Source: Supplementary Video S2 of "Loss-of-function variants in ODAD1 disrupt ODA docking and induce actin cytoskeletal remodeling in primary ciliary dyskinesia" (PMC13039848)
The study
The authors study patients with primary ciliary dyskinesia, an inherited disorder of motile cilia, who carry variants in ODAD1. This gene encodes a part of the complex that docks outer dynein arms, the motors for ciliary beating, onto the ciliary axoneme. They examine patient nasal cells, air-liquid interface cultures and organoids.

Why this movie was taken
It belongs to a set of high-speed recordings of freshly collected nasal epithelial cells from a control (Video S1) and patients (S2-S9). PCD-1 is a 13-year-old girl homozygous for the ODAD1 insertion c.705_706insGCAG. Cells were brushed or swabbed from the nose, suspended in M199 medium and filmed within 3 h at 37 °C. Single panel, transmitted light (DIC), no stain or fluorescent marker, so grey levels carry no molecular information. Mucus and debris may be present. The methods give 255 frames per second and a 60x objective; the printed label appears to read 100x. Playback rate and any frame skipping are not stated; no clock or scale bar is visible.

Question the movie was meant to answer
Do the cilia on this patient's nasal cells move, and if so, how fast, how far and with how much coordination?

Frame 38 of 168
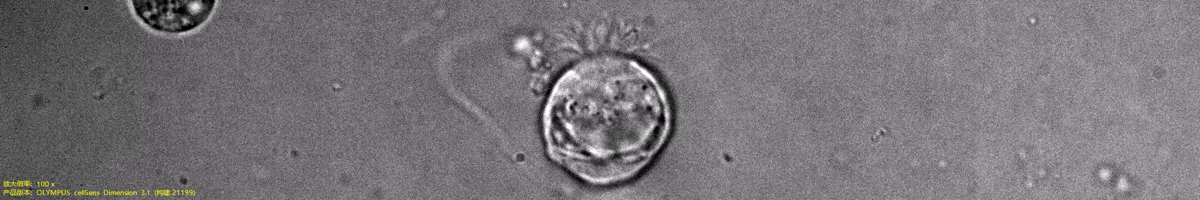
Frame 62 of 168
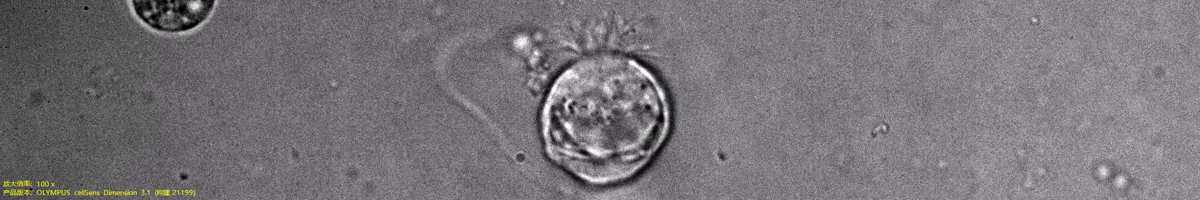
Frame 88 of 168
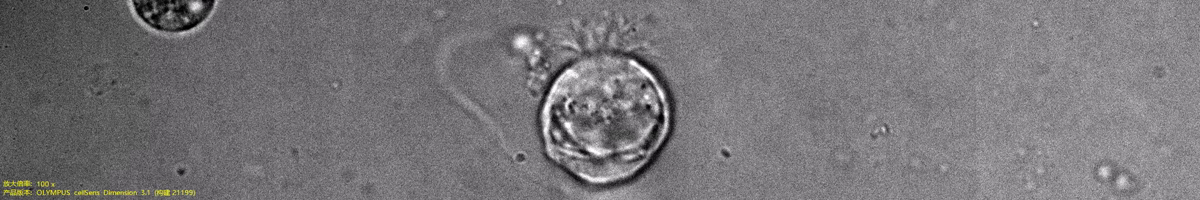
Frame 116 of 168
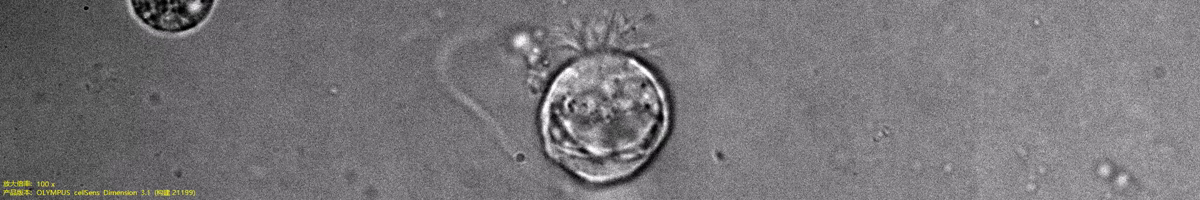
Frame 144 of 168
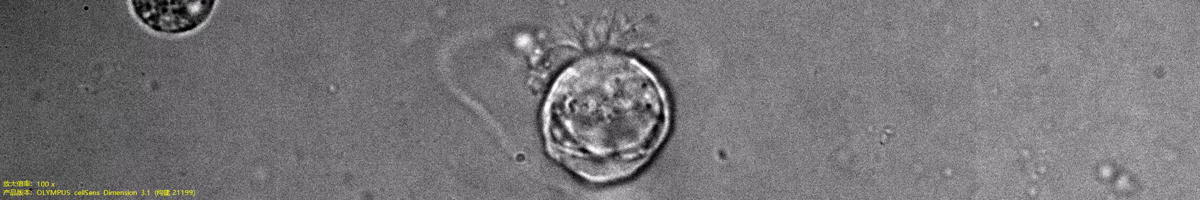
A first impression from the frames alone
The one moving shaft lifts at nearly beat-like intervals, although its amplitude collapses. Seen, using the per-frame readings in the notes: counting the weak lifts as well as the strong ones, peaks fall near frames 12, 38, 59, 88, 111 and 144. The intervals are 26, 21, 29, 23 and 33 frames, averaging about 26, or roughly 10 Hz if frames are consecutive at 255 per second. The summary counted only four lifts. The control cell of Video S1 was read at about 41 frames per sweep, so this shaft is not slower than the control. Established: losing outer arms usually lowers beat frequency. Inference: the axoneme may still have a working oscillator that sets the timing but too little force to build a full bend, or the timing may be chance. The first and last lifts are small and could be picked out of noise.

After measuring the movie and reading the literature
One patient cilium twitches; its rhythm is unproven
On the one filmed nasal cell from a child with ODAD1-related ciliary disease, one edge cilium makes four clear small lifts and two faint ones about 26 frames apart, but the record is too short, the lifts too uneven and the playback clock too uncertain to say that a normal-speed beat rhythm survives.

Three tests that the claim needs cannot be run here: a record of several seconds, a known frame interval, and other cells of this brushing. What can be counted is 4 clear lifts of 6 claimed, in one shaft of one cell.

The cell is a rounded nasal cell from a girl homozygous for an ODAD1 frameshift, with a nearly still ciliary tuft. The lifts are real. Cell and suspended particles shake with a period near six frames, so every frame was registered on the body. The shaft still rises near frames 38, 59, 88 and 111, by 3.4-9.9 degrees against frame-to-frame changes of 0.3. Frame 12 is marginal and 144 appears only at permissive thresholds. Lifts follow neither body nor fluid. Five of six other shafts do not follow them; the adjacent lower shaft does (r 0.54), so two neighbours may move together.

The rhythm remains undecided. Intervals of 25, 22, 29, 23 and 31 frames are more even than most autoregressive noise (P about 0.01-0.05, thresholds explored afterwards) and as even as in control windows of equal length. Against this, no spectral line exceeds noise, heights vary fivefold and durations threefold, and the shaft is almost silent after frame 126. That spectral failure is weak evidence: such a test detects only 32% of clip-length windows from visibly beating control cilia. Amplitude does not decline steadily; the largest lift is the fourth of five main peaks.

The conversion to 10 Hz is also insecure. The control beats at 42-50 file frames, 5-6 Hz if frames are consecutive, slow for the paper's controls. The patient file has 168 frames against 2,000. Particle diffusion argues against twelve-fold thinning but not two- or three-fold, which would turn these intervals into the published rate.

The paper's own counts speak against a preserved clock: 18 of 18 PCD-1 brushing bundles near 3-5 Hz, 0 of 54 beating in PCD-1 ALI culture, and organoids with this variant at zero. It already describes irregular residual movement and warns of apparent retained motility in brushings. Earlier ODAD1 work reports mostly immotile cilia with a few in stiff, dyskinetic beating, or slowed beating that keeps its form, the opposite of the proposal.

I conclude that this is most likely ordinary residual twitching. That dynein drives it, and that any oscillator persists, are untested. A raw recording of several seconds with timestamps, tracking many shafts, would settle it.

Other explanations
1) A preserved oscillator with reduced force (reader's idea), about 13%. For: CV 0.13-0.15 over 4-5 intervals, like control. Against: the authors' 18 PCD-1 brushing bundles all lie near 3-5 Hz, 0 of 18 near 10 Hz; 0 of 54 PCD-1 ALI bundles beat; for the same variant 0 of 20 organoid readings are above zero and essentially none of 106 organoids is motile (read by eye); near silence after frame 126.
2) A slow low-amplitude beat at 3-5 Hz in a clip thinned 2-3 fold (26 frames at about 100 fps is about 3.8 Hz), about 17%. For: matches Fig. 2d; 168 frames in the file against 2,000 in control. Particle diffusion (relative MSD growing about 0.6-1.6 px2 per frame), with assumed 0.5-um particles and 0.108-um pixels, gives an interval of a few ms: against 12-fold thinning, but it cannot exclude 2-3 fold.
3) Passive flicking by shaking, fluid or unseen contact, about 5%. Against: checks.
4) Tracking noise: excluded for 38, 59, 88, 111; possible for 12; likely for 144.

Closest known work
Nearest: PMC8835943 (opened at matched passages). Truncated ODAD1 beats at 6.1 Hz against 15.6 Hz with near-normal waveform, the reverse of the claim; it cites earlier ODAD1 cases as mostly immotile with only a few cilia in 'stiff, dyskinetic beating', which fits this cell. Left as new: only the 4-5 intervals of one shaft, unproven as a rhythm.
PMC13039848 (source; opened at matched passages): same patient, residual irregular movement at 3-5 Hz; no single-shaft timing.
PMC10651219 (opened at matched passages): ODAD1 splice variants, 0.78 Hz against 11.99 Hz, not completely immobile, coordinated.
PMC12984594 (opened at matched passages): DNAI1 and DNAH5 cases static or slow (0-2.5 Hz).
PMC2650261 (opened at matched passages): DNAI1-deficient cilia immotile until rescued.
PMC10139691, PMC5349678: search results only.

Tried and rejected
Body motion as the source of lifts: rejected. Fluid sloshing: rejected. Twelve-fold frame thinning: disfavoured, with assumed sizes. Spectral line at 24-28 frames: not significant, but the test has only 32% power on control windows, so inconclusive. Steady amplitude collapse: rejected. Wrong dust position in a check, corrected in a check, where the fixed dust has lag-1 MSD 0.008 px2. PCD-5 clip as a clock calibrator: failed.

